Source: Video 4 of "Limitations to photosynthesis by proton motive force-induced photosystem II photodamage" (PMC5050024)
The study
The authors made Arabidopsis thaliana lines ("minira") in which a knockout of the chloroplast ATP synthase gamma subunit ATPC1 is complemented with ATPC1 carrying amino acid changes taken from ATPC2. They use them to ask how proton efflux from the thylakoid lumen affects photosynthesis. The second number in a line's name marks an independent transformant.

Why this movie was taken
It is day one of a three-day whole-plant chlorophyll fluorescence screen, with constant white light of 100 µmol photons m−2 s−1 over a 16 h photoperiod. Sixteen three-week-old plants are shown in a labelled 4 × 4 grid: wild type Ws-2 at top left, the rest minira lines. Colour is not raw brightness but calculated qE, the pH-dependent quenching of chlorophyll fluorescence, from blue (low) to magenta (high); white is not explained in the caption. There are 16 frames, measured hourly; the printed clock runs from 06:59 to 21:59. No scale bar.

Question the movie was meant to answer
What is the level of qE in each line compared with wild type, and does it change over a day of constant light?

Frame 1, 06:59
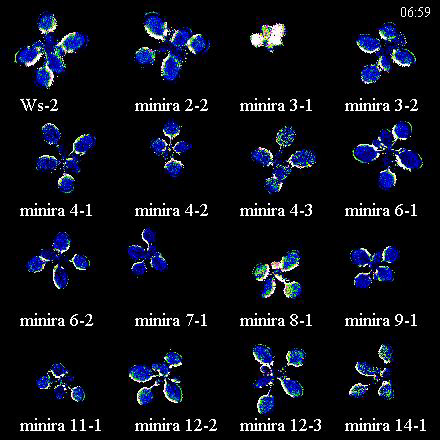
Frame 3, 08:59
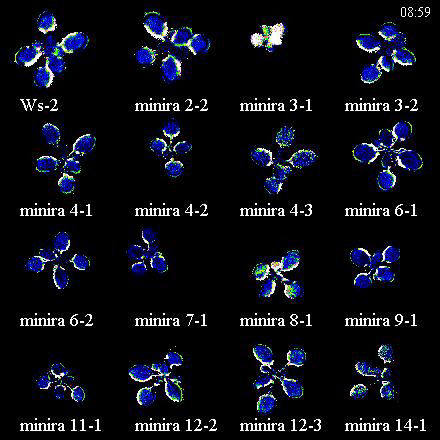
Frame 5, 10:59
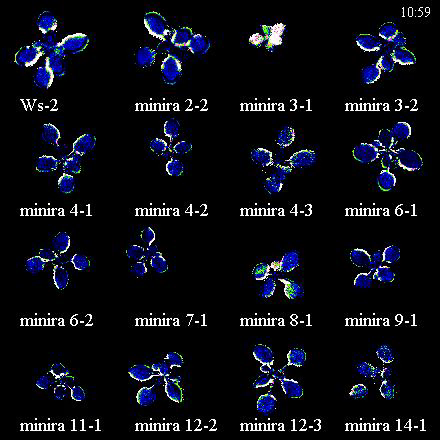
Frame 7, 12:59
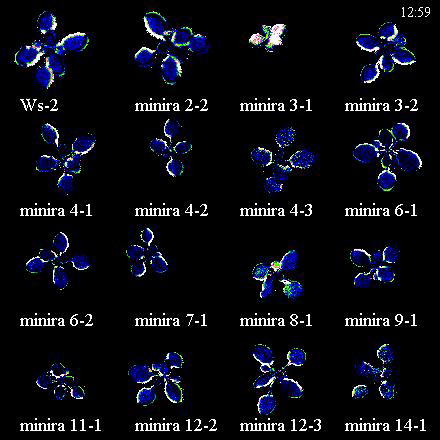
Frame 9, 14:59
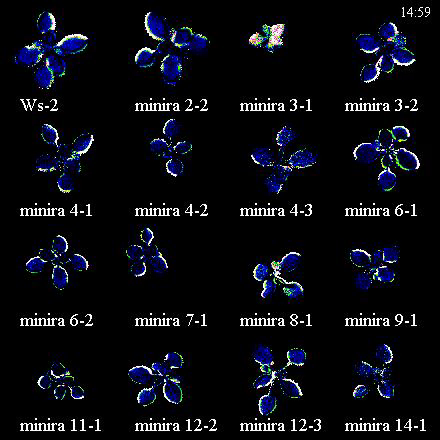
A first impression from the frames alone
Shared fall and partial evening return of qE under constant light. Frames: blade qE falls through the morning in every plant, reaches a low around 14:59 to 17:59 and creeps up in most by 21:59, although the light does not change. The turn precedes lights-off, so no light change triggers it. Inference: a metabolic or clock-driven change in stromal ATP use could alter proton efflux, but chloroplast or leaf movement relative to an earlier maximum-fluorescence reference could give the same curve.

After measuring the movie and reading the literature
Falling qE mostly moves together with qI
Under unchanging light the calculated quenching signal of these plants falls until mid-afternoon and creeps back, but a second signal computed from the same pre-dawn reference does the same, so much of the curve is probably a drift against that reference, although a small real change is not excluded.

The finding says that leaf qE falls through the morning and partly returns although the light never changes, and offers two readings: changed proton efflux, or optics acting on an old reference. The course is real. The reference reading is the likelier main cause, but the test that would settle it cannot be run: raw FM' and FM'', a fresh dark reference and parallel absorbance are not in these files.

I outlined leaves with the day-one ΦII movie and measured blade interiors. All 15 unsaturated plants fall, with troughs mostly at 14:00-18:00; 59 of 59 leaf quadrants fall and 56 end higher. The colours exaggerate this: plotted wild-type qE falls about 12%, with no return. One last-frame rise, in 6-1, is posture.

qI, which should report photoinhibition, falls with qE. Both use one FM image taken before dawn. Any later brightness change scales qE and 1+qI alike and leaves qE/(1+qI) flat. In the paper's plots this ratio stays within 4% from morning to trough in 8 of 12 genotypes read, four of them with a reading-error estimate. In the movie, adjusting for qI shrinks the fall in 14 of 14 plants, by about four fifths in the median, while the same binning detects true qE change on day two.

Several results go the other way. The ratio falls 10% in 3-1, 9% in 2-2 and about 6% in 14-1, and rises about 15% in 11-1. Thirteen of 14 plants keep a small fall after adjustment. Hourly changes of qE and qI are unrelated in wild type, and slopes across time and across space differ. The signals share noise. A flat ratio could also arise if real qE and an independent qI fell by matching amounts. I therefore give scaling about 60%, a true qE change 25% and a slow quencher 15%.

What alters brightness is untested. Chloroplast movement is a candidate: the same laboratory corrects for it elsewhere (PMC5853797), and this paper avoided it in spectroscopy with red light but imaged under white. Posture, growth or lamp drift remain.

The paper plots the course in most line panels I opened without discussing it in passages I read; four line plots were not opened. Practical message: check small hourly drifts of qE against qI before reading them as lumen pH.

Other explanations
(a) Real daily change of lumen pH or proton efflux, clock or metabolic: about 25% as main cause. For: adjusted residue in 13 of 14 plants; ratio dip in 3 of 12 genotypes, with a return in 3-1 (9%) and 14-1 (about 6%). Against: it must match the qI fall by chance in 8 of 12; LEF is flat in the four genotypes checked besides Ws-2 (3-1, 11-1, 2-2, 8-1), though flat LEF does not exclude it.
(b) Slow relaxing quencher (zeaxanthin, photoinhibition): about 15% as main cause. An additive one should lower qI, leave qE flat and raise the ratio. 11-1 fits (qE about flat, qI falling); the other 11 genotypes do not. Incomplete relaxation in 2 min darkness could mix qE and qI.
(c) Chloroplast movement as the source of scaling: untested. Spectroscopy used red light to avoid reading it as qI; imaging used white LEDs. The many-hour course is slow for accumulation alone.
(d) Leaf posture or registration: explains rims and the last 6-1 frame; a tilt of single leaves does not easily give 59 of 59 quadrants.
(e) Lamp, flash or camera drift: a common factor, not excluded.

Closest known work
PMC5853797 (passages opened) is nearest: same laboratory and imaging method, including constant 100 µmol days. It states that chloroplast relocation influences NPQ and corrects qE and qI with factors c' and c''. Same: multiplicative interference. Differs: chloroplast-division mutants; no daily qE drift in constant light in what I read.
PMC5050024 (source, opened): plots the course and names chloroplast movement as a qI confound for spectroscopy.
PMC9630222 (passages opened): time-of-day NPQ in Pulmonaria, higher at night; PSII yield changes there, whereas LEF is flat here.
Left as new: only the check that qE and qI drift together in this dataset. The literature search was abstract-level.

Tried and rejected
Masking on the qE movie (low qE is black): replaced by ΦII masks. Converting colours to units: not possible, scales differ between movies and days. My first reading that a flat ratio by itself excludes real qE change: withdrawn, because qI falls too and a matched fall of both also gives a flat ratio. Hourly differences and slope comparison came out mixed and partly against me. Unexplained: 11-1 has the lowest interior qE in this movie but about twice wild type in its plot.

